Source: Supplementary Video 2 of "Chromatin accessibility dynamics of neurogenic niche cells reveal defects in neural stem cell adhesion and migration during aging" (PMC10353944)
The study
The authors compare quiescent and activated neural stem cells from young and old mice, using chromatin profiling, culture assays of adhesion and migration, and brain sections. They also test Y-27632, a small-molecule inhibitor of ROCK, a kinase that regulates the cytoskeleton.

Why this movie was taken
It is the inhibitor-treated example in a live-cell migration assay. Primary activated neural stem cells and progenitors from old mice (20–24 months) were grown with 10 µM Y-27632 for 48 h, sorted for live cells, and replated at low density on poly-D-lysine with the inhibitor still present. Single panel: phase contrast (grey-teal) overlaid with red Syto64, a cell-permeant nucleic acid stain used to track cells. Incucyte, ×20 objective, one image every 30 min for 20 h, beginning soon after plating; clock at bottom right (h:min:s). Scale bar 50 µm. The untreated cells are not in this movie.

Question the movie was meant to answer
How do old cells treated with the ROCK inhibitor look and behave on the plate over 20 h, and how much, if at all, do they move?

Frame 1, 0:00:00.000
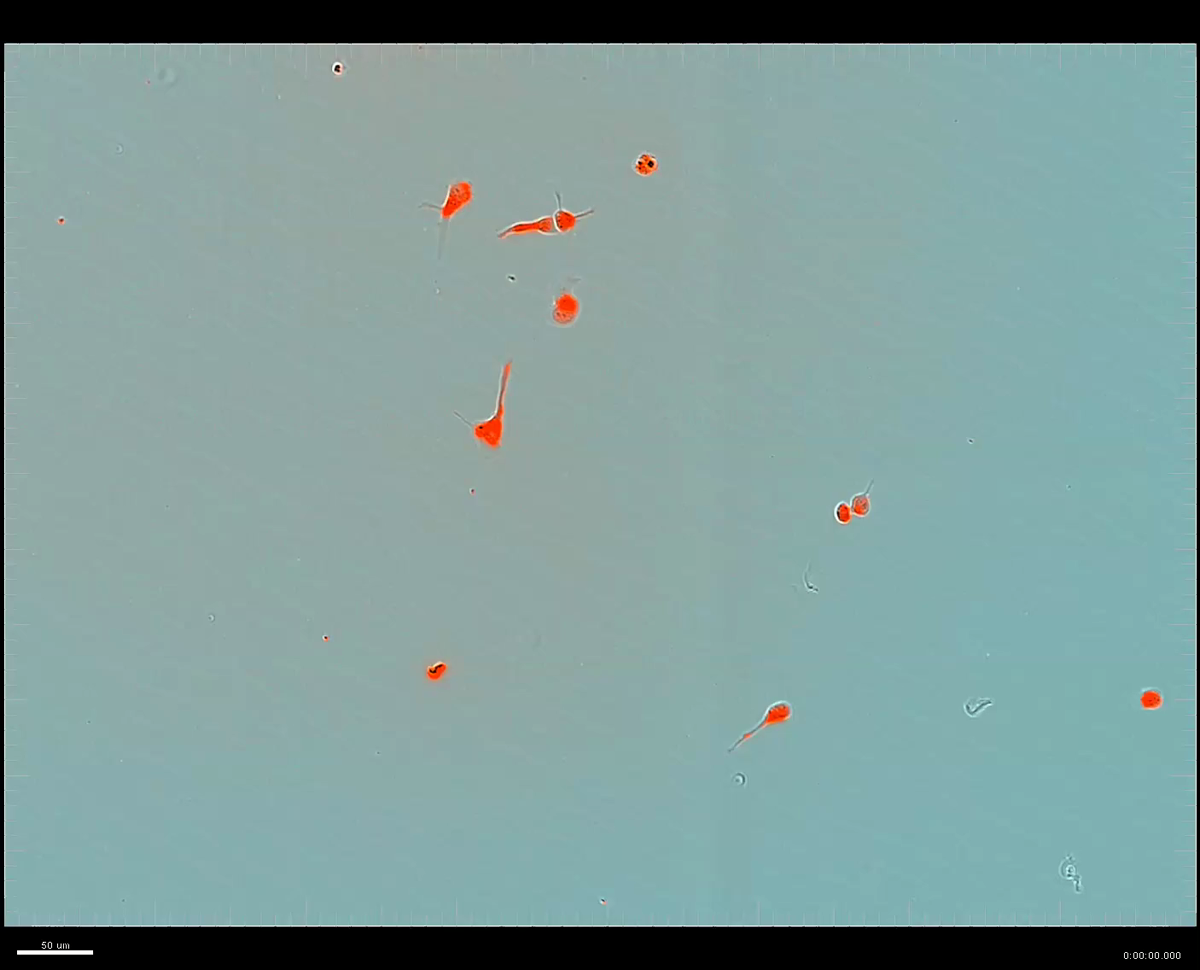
These are activated neural stem cells and progenitors from the old mouse subventricular zone, a niche whose neuroblast descendants normally migrate to the olfactory bulb. To crawl, such a cell extends a process, attaches it, pulls the soma forward and releases its rear. ROCK, acting downstream of RhoA, sustains myosin II contraction and, through LIM kinase and cofilin, stabilises actin. Inhibiting it with Y-27632 should weaken contraction and adhesion maturation and favour protrusion, but whether that speeds a cell up or leaves its rear stuck depends on the cell and its substrate. Poly-D-lysine holds cells largely by charge, and the low density leaves them room to move alone.

The cells are already attached and differ in state. Several are polarised: one has a triangular soma with a roughly 45 µm process plus a finer one, another has a single tapering process, and an elongated cell touches a neighbour bearing thin processes. Such long, thin extensions fit low contractility, though progenitors can make them without drug. Other cells are round, and one with dark inclusions is probably dying. Syto64 fills somata and thicker processes, probably because it binds cytoplasmic RNA as well as DNA, so it reports cell position rather than the nucleus alone. Movement cannot yet be judged.

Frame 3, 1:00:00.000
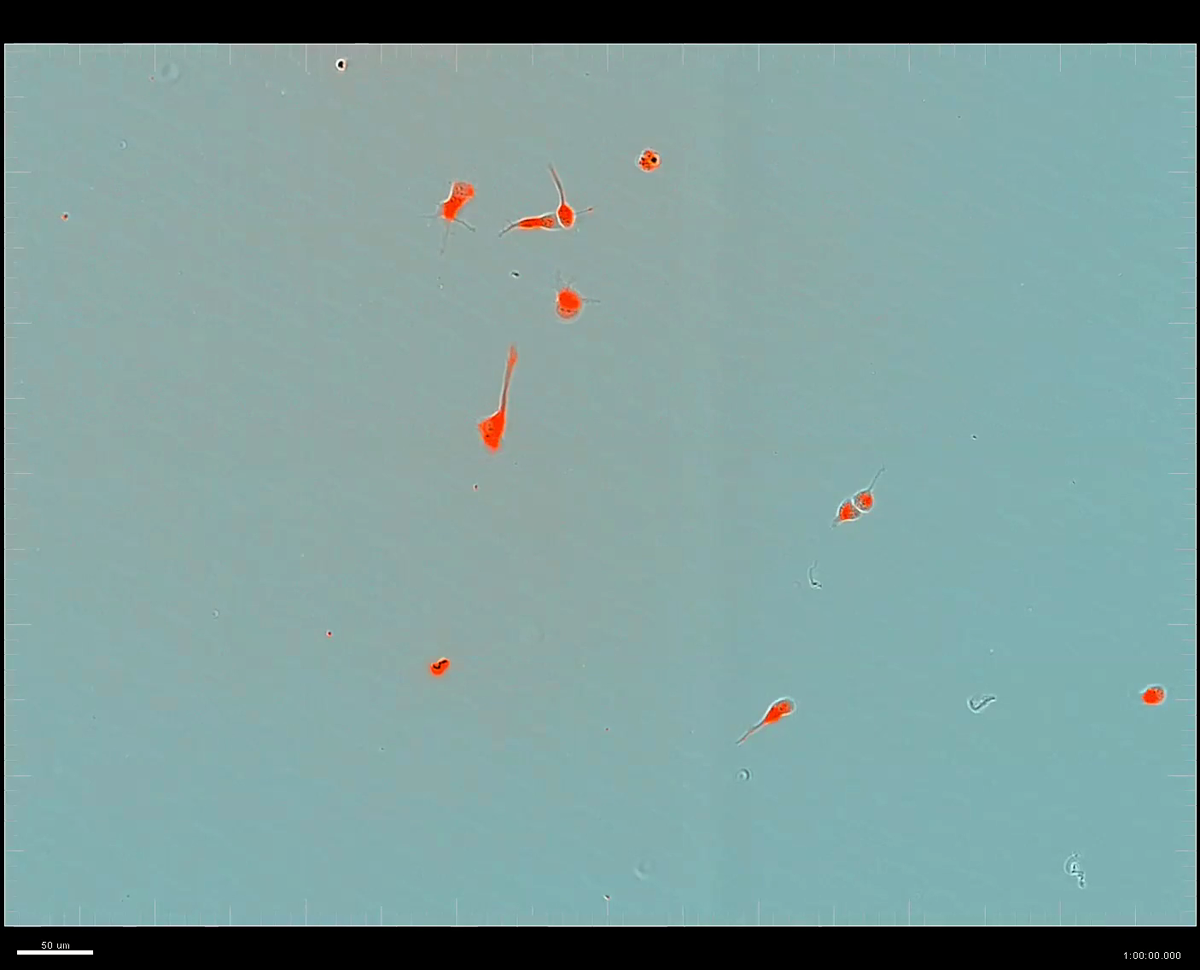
The cells are reshaping their processes rather than travelling: relative to the debris, which shares a small stage drift, somata stay within a few micrometres of where they began. In the touching pair, the cell with thin processes lengthens one by roughly 15 µm while its opposite process thins to a fine strand ending in a small bead, as if the cell were favouring one direction. The cell with the long process loses its finer one within 30 min, and the long process gains several micrometres and a broader tip, probably a growth-cone-like protrusion. A rounded cell sprouts fine extensions, and in the other pair the compact partner flattens and tapers away from its neighbour.

Retraction therefore persists under Y-27632, probably through residual myosin activity or cytoskeletal disassembly. Some of the spreading may simply be recovery from replating. The cell with dark inclusions stays round and inactive, consistent with dying. Protrusion has not yet pulled a soma forward.

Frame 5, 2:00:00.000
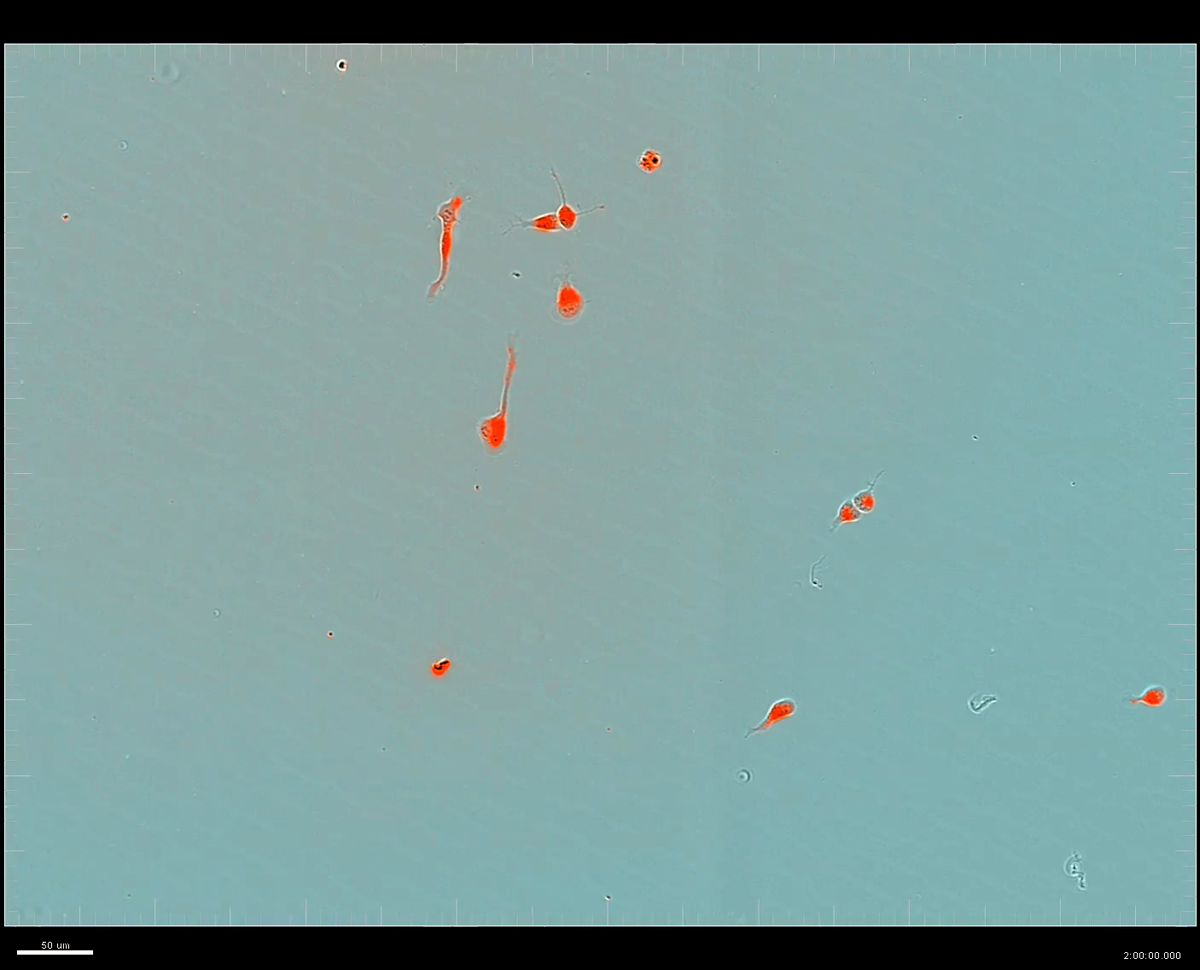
One cell has now gone beyond probing. Over the hour it turns one of several thin processes into a thick leading one with a broad tip, the competing processes mostly disappear, and its main Syto64-stained mass moves roughly 25 µm into it. A paler granular body behind the stain, probably the nucleus, follows only about 15 µm, and the rear stays near where it began, still stained. Cytoplasm is therefore flowing into the new front ahead of the nucleus and without rear release. That is what weakened contractility might produce, though the rear may simply be lagging.

Elsewhere protrusion remains uncoupled from soma movement. The long-process cell extends a faint tip while its soma rounds up in place. The rounded cell drops a lateral spike and keeps a tuft on one side, probably beginning to polarise. In the touching pair, the elongated cell withdraws toward its partner, leaving fine branches. The partner's beaded process regrows as its other one thins, so the direction suggested earlier was not a lasting choice.

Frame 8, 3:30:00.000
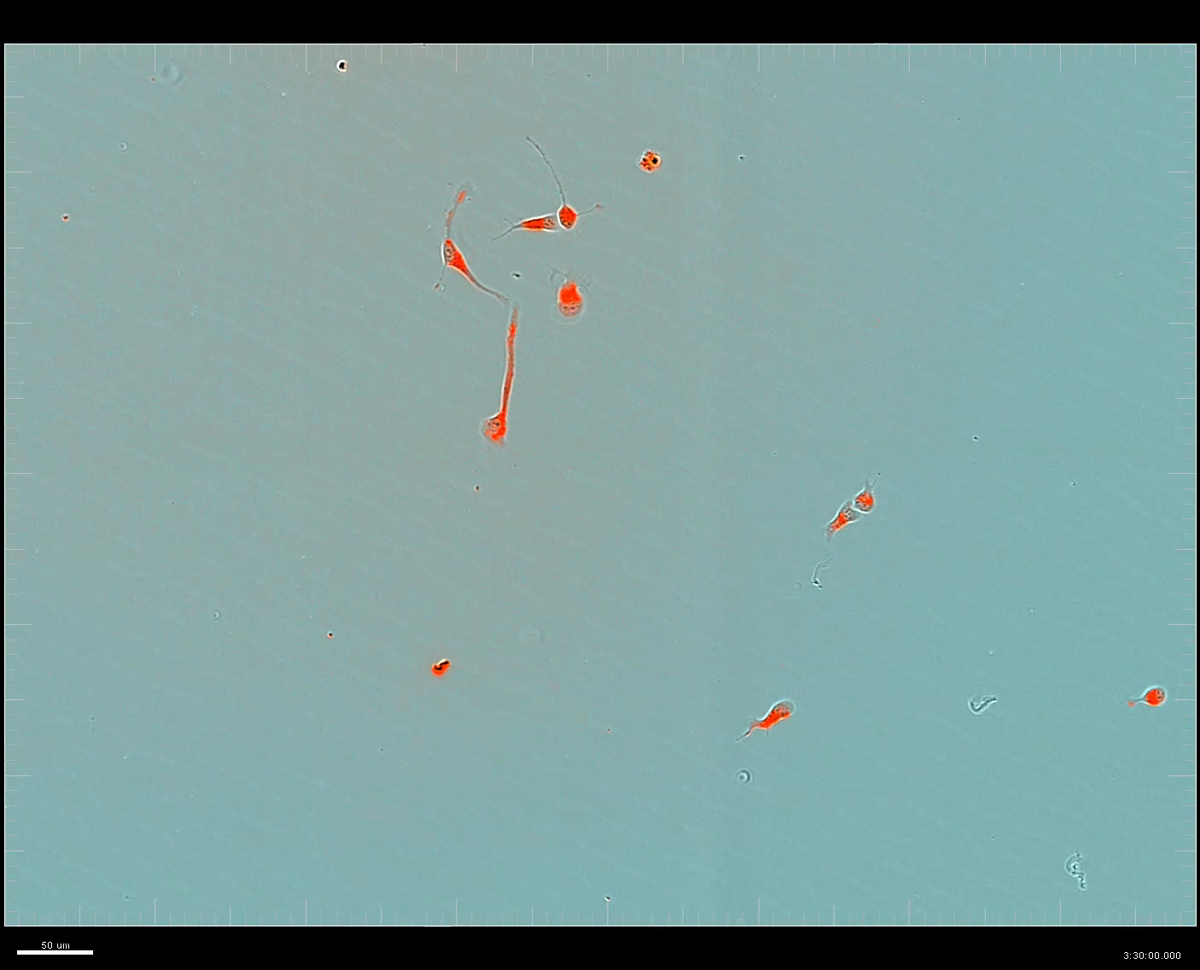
The cell that began moving now completes a step and steers by branching. A side branch sprouts from its leading process by 2:30 and lengthens as the original withdraws to a short remnant; stained cytoplasm and then the soma enter the new branch. The granular body, probably the nucleus, advances roughly 25 µm, mostly after 3:00, while the broad rear thins into a beaded, still-attached trailing process. The soma can therefore move before the rear fully releases, along a route its cytoplasm has already entered.

The long-process cell may be preparing similarly: its process gains roughly 25 µm, mostly in the last half hour, and fills with Syto64 while its pale, granular soma stays put. The two tips now meet or nearly meet, but attraction cannot be inferred.

Growth alone does not commit a cell: one partner in the touching pair doubles its process to about 50 µm, but its soma stretches into it and then rounds back. Elsewhere, a solitary cell extends a process at 3:00 and withdraws it by 3:30.

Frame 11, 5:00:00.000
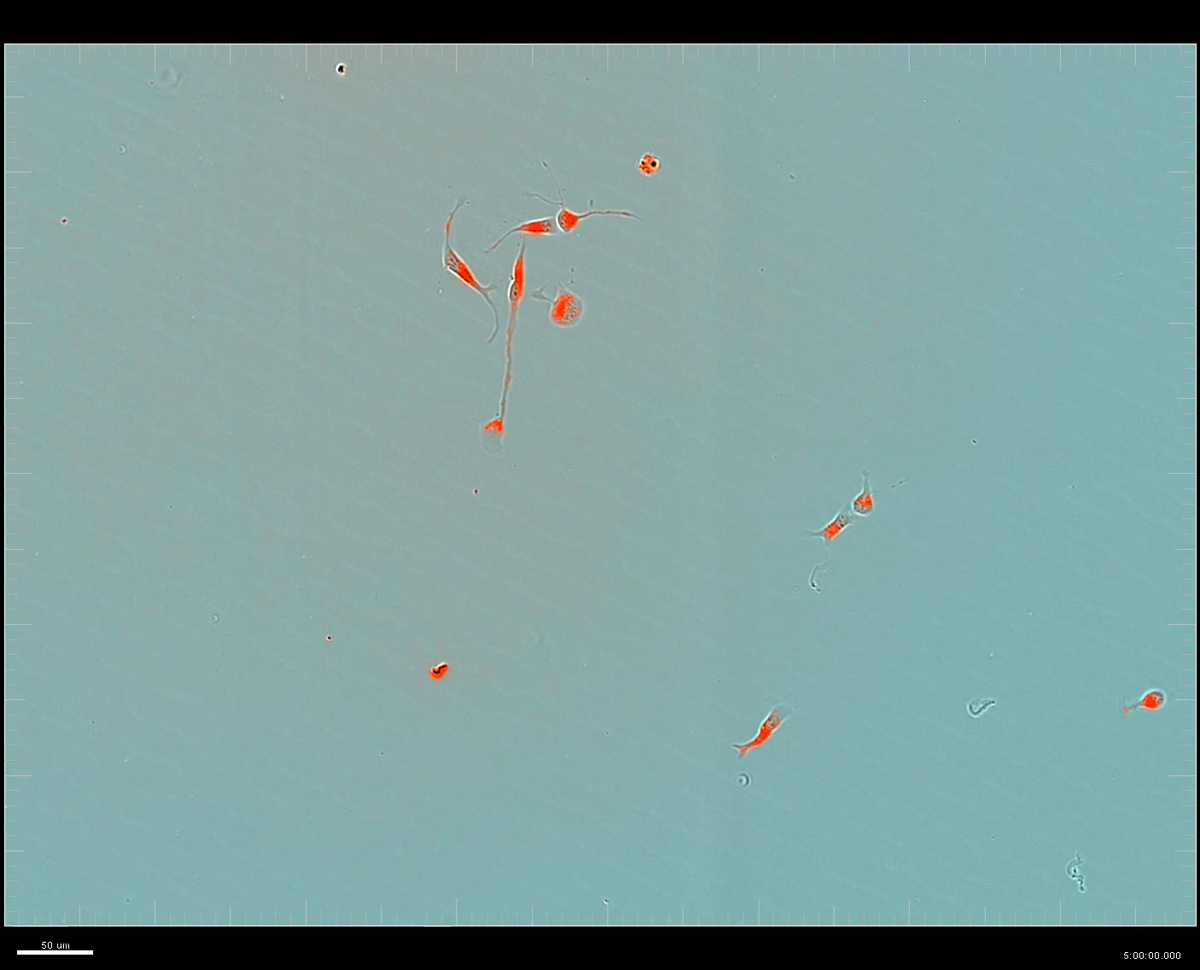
The long-process cell now moves, bearing out the idea that its process was preparing a path. Its granular soma leaves the old base and slides roughly 90 µm along the process in 90 min, fastest in the first half hour (about 40 µm) and then slowing. Syto64-rich cytoplasm leads the probable nucleus. The rear does not follow: a stained remnant with a pale, flattened margin stays at the starting point, tethered by a long trailing process. Rapid soma advance is therefore possible despite ROCK inhibition, perhaps using microtubule motors or residual myosin, while weak rear contraction or sticky poly-D-lysine could explain the tail.

The soma passes its neighbour's leading process at 4:30, and that process bends alongside it and lengthens backward. The contact thus neither stops the mover nor holds the two together. The neighbour's own soma advances only about 10 µm.

In the touching pair, one partner grows a new process of about 45 µm away from its partner as its earlier long one breaks down, yet its soma stays put. The tufted cell briefly polarises, then rounds and spreads.

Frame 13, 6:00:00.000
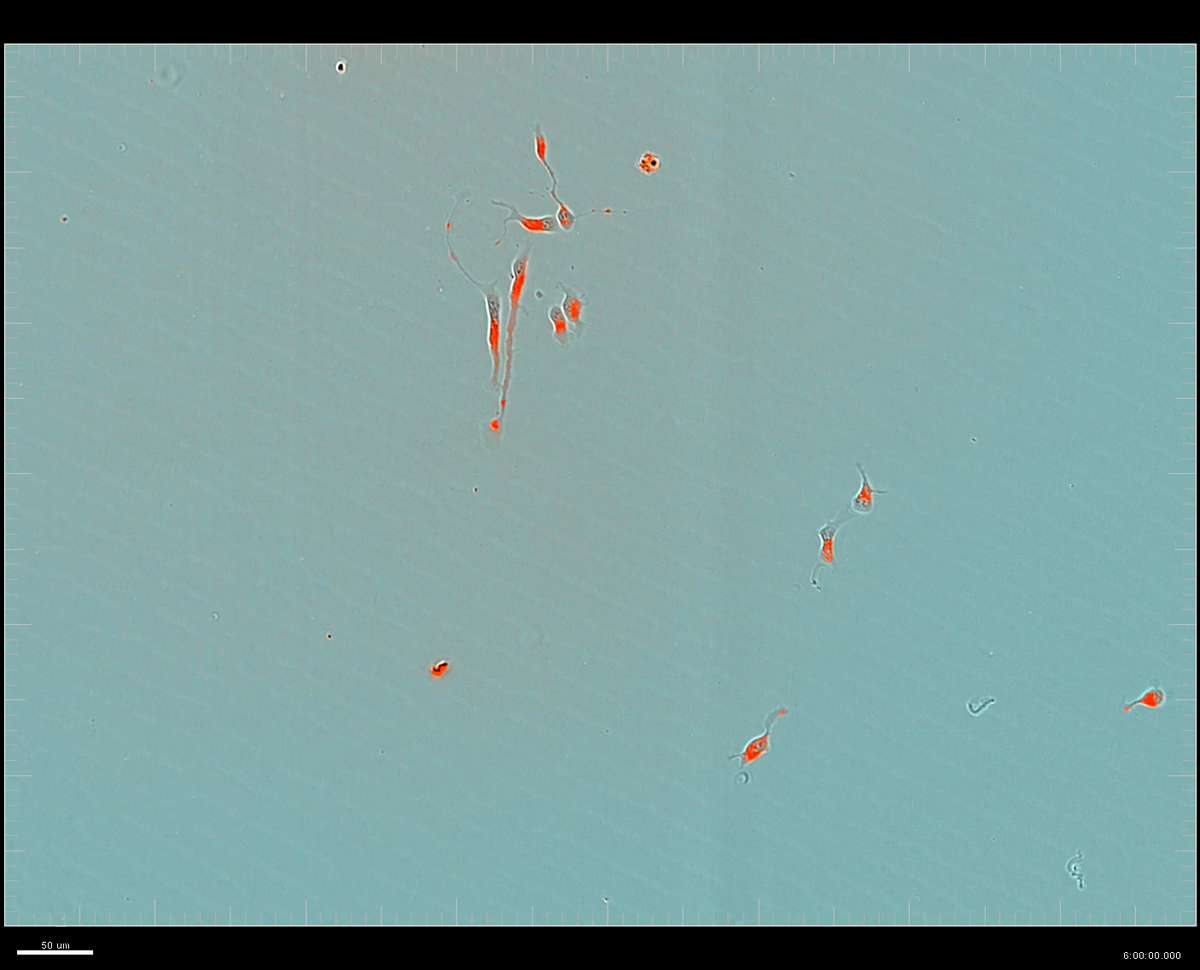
The tufted cell appears to have divided: it drops its processes, is pinched in two by 5:30, and by 6:00 is two smaller cells, each with its own Syto64-stained mass and pale body. Its earlier rounding was therefore probably entry into mitosis, not failed polarisation. Cleavage uses RhoA-driven actomyosin, so enough contractility apparently persists despite Y-27632.

The first mover turns back and advances roughly 45 µm. At 5:30 it has two competing leading processes; it keeps the one pointing away from the touching pair and leaves a long beaded tail. The long-process cell instead reaches that pair at 5:30 and stalls. By 6:00 its stained cytoplasm lies behind the probable nucleus, toward the thickened trailing process, suggesting polarity reversal, perhaps prompted by contact.

In the touching pair, one partner pushes stained cytoplasm about 50 µm into a new process while its granular body stays put; its old process breaks into beads. The other pair separates, leaving a fine strand.

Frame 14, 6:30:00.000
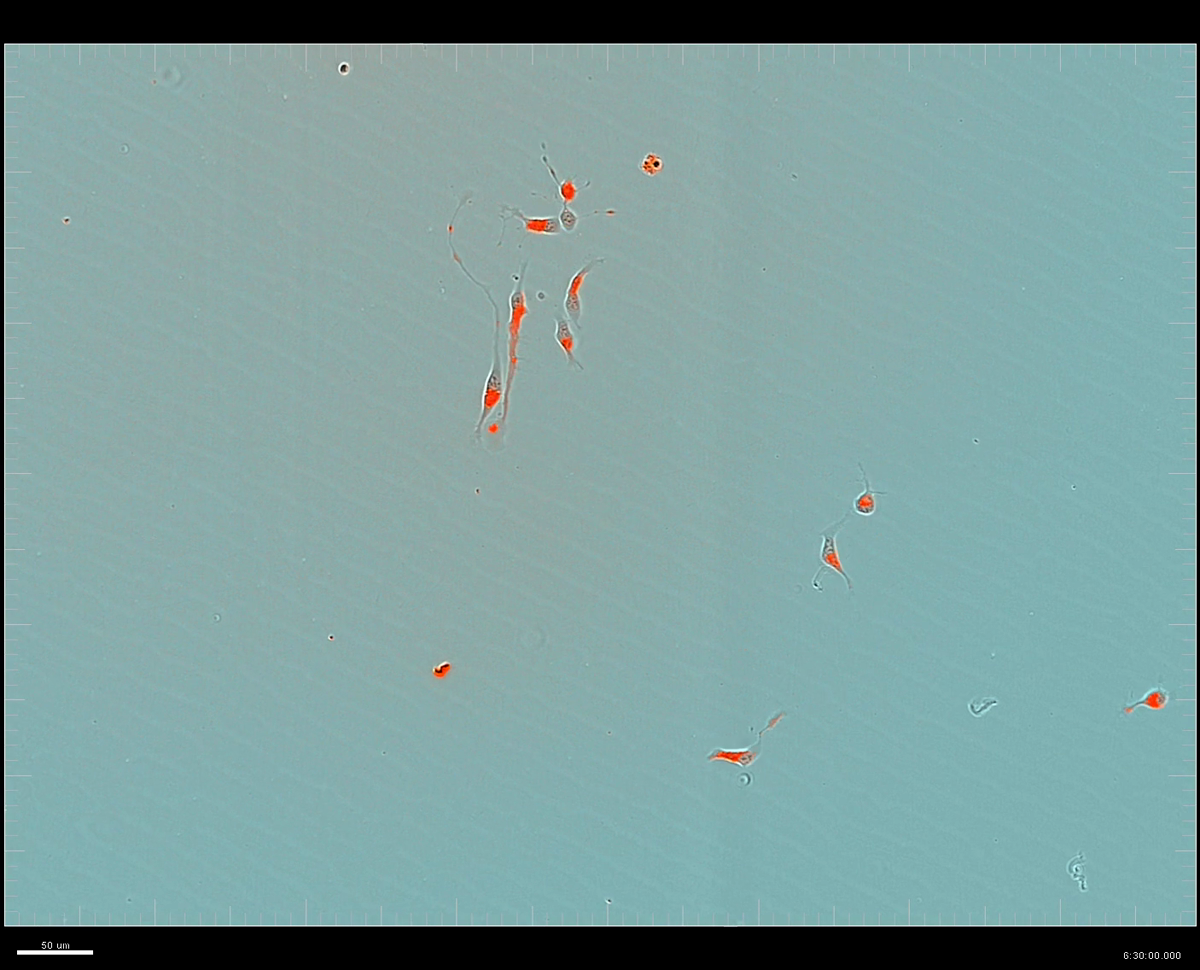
The long-process cell now confirms its polarity reversal: its granular soma backs roughly 20 µm away from the touching pair along its own trailing process, which remains stained and sprouts fine side spikes, with the old base still attached. An unreleased rear can thus serve as a return path, though whether contact triggered the turn remains a guess.

The first mover advances about another 45 µm alongside it, stained cytoplasm ahead of the probable nucleus, still trailing a long beaded process.

The putative daughters elongate in opposite directions, their pale bodies facing each other and stained cytoplasm pointing outward. They separate within 30 min, strengthening the case for division and showing rapid repolarisation afterward.

In the touching pair, the cytoplasm pushed into the long process recoils roughly 30 µm to a rounded mass beside its immobile granular body, leaving a beaded remnant. Without nuclear follow-through, the advance collapses, perhaps through membrane tension or residual contractility.

